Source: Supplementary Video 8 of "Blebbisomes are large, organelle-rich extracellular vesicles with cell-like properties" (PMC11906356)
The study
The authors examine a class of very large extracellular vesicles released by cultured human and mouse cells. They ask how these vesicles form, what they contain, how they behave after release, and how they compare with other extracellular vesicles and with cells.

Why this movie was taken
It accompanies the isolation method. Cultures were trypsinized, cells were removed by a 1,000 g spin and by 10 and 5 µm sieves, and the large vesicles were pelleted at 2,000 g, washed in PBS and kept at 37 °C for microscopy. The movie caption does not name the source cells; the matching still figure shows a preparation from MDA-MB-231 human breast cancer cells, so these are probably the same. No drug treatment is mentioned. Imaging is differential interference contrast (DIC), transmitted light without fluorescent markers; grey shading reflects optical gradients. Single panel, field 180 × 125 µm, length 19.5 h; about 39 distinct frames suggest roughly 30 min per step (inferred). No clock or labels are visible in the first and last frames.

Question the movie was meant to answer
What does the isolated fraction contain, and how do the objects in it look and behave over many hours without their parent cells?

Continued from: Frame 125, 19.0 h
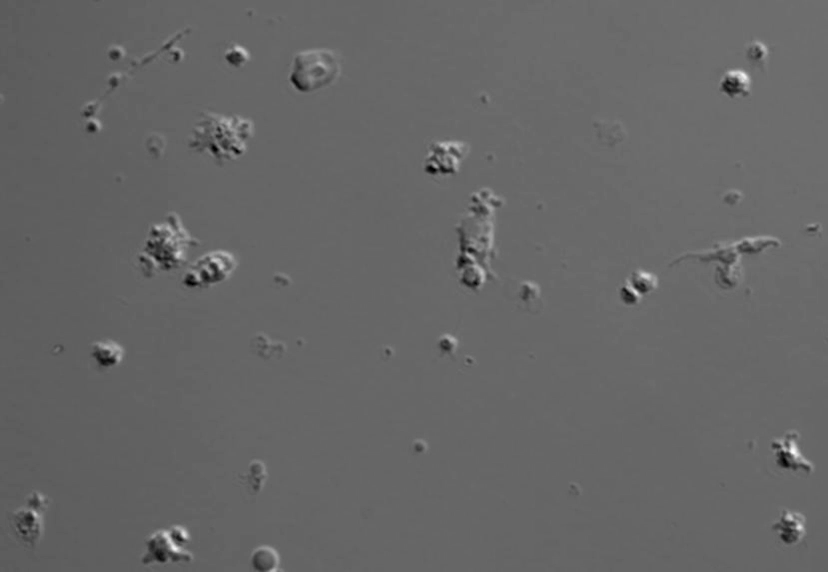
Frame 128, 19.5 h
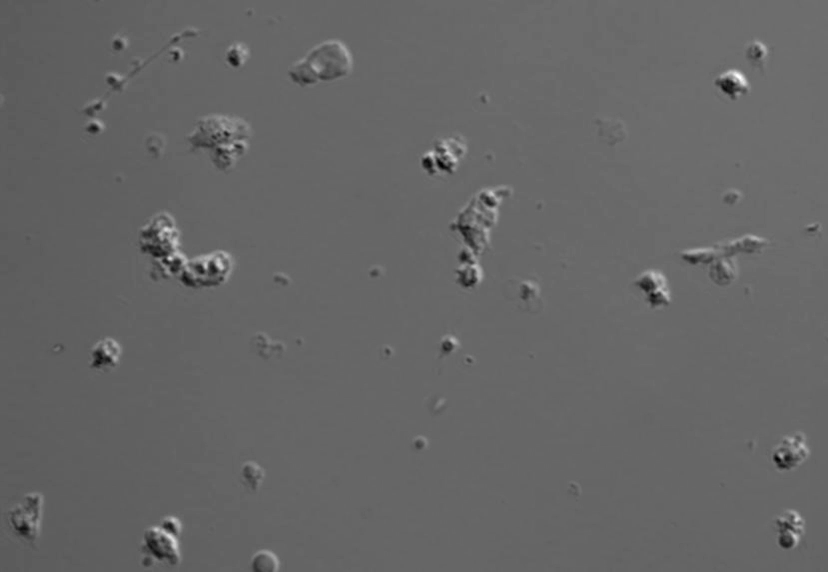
At the end of the recording the vesicles are still contracting and redistributing cytoplasm, so at least part of this nucleus-depleted fraction has kept its mechanics for 19.5 h. The two-lobed vesicle beside the tapering piece rejoins its smooth spheres into one knobbly mass, so the constriction did not complete a division. The tapering piece withdraws its thin curved process to a thick, blunt end. The former rod gathers its upper knobs into a sheet with one drawn-out corner, narrowing above a basal knob, as if tension shifted again.

The lowest left-hand vesicle pulls in its feet, and the bulb above it shortens its granular tail, favouring stretching over leakage. The large smooth vesicle opens from a compact, pitted oval into a broad smooth dome with a small knobbly end, probably as cytoplasm is squeezed into one large bulge. The uppermost left-hand vesicle spreads into a thin sheet with its knobs drawn to one side. The other two left-hand vesicles now meet through a knobbly bridge; fusion is unproven. Most small particles remain inert, as do the ghosts and the smooth sphere at the lower field edge, and DIC still cannot exclude an escaped cell among the larger bodies.

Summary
The fraction consists mainly of membrane-bound parcels of cytoplasm, and many larger ones behave as if they kept a working actomyosin cortex. Contraction would drive cytoplasm into blebs, and adhesions would hold corners and threads under tension. From 0.6 h lumpy vesicles rearrange their knobs while most 1–3 µm particles stay inert. The rod becomes a taut triangle by 3.1 h, hangs on to a beaded arm by a fine bridge at 10.7 h, reels it in by 11.5 h and still redraws its corners at 19.5 h. The upper-central body radiates fine processes 12–15 µm long around 6.9 h, then from 9.8 h repeatedly shows a clear bleb at one spot that shrinks and returns. The upper-left strand stretches to about 25 µm by 16.9 h. Most separations reverse, so lasting division is unproven. A minority stop changing shape, and some then fade to ghosts or remnants. Shape change between frames in most large lumpy vesicles is not clearly lower at the end than at the start, although contractility, adhesion and energy supply are inferred from shape alone. Reviews of this vesicle class report working mitochondria and activity for up to 72 h (PMC12540046), which would fit.

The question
The movie answers partly. Behaviour is clear: comparison of 0.0, 3.1, 10.7, 16.9 and 19.5 h shows many large vesicles blebbing, spreading, stretching and rounding up repeatedly. Sustained travel is rare; the clearest case is a vesicle about 4 µm across that moves some 12 µm between about 8 and 14 h, while inert bodies stay within about 2 µm. Contents are less clear. The fraction is mixed, holding granular lumpy bodies, smooth spheres, adherent-looking strands and sheets, inert small particles and faint remnants. DIC cannot identify nuclei, mitochondria or intact membranes, so vesicles cannot be firmly separated from apoptotic fragments. The lower-left body, round within a skirt at 0.0 h and spread by 3.1 h, may be an escaped cell. This movie has no inhibitor or dead-vesicle control, but in a companion movie a vesicle treated with raptinal rounds up, turns into a pale, haloed remnant and stops remodelling, while its control keeps changing shape. Half-hour sampling misses single bleb cycles.

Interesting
First, activity broadly follows size, but not strictly: a roughly 4 µm vesicle below the former rod puts out and withdraws fine processes from at least 4.6 h to the end, and another of similar size is the one that travels. Inherited cytoskeleton or mitochondria may matter more than volume. I am moderately sure of the pattern. Test: image actin, mitochondria, DNA and an ATP sensor together, then inhibit myosin II or ATP production.

Second, loss of blebbing can come well before collapse. The sphere beside the former rod loses its knobs by about 9 h, hardly changes until 15.5 h, and by 16.0 h is a faint core with empty-looking rings; a smaller sphere rounds up before becoming a ghost at 5.7 h. The body under the tapering piece also rounds and pales without vanishing. Failing contractility or energy followed by membrane rupture is likely, but two collapses are few. Test: membrane-impermeant dye, an ATP sensor and a cytosolic marker, at minute intervals.

Third, the upper-left strand thins to a thread with bead-like swellings, seen at 19.5 h, yet remains largely continuous. A sphere lies free beside it from 14.0 h, just after a similar knob sat on the strand, with a short stalk or bead between them later. Tension-driven membrane pearling could thus begin secondary fragmentation; alternatively, actin or microtubules may support the thread. I am unsure, because the knob and the sphere cannot be followed continuously. Test: fast membrane and cytoskeleton imaging, with photobleaching to check continuity.

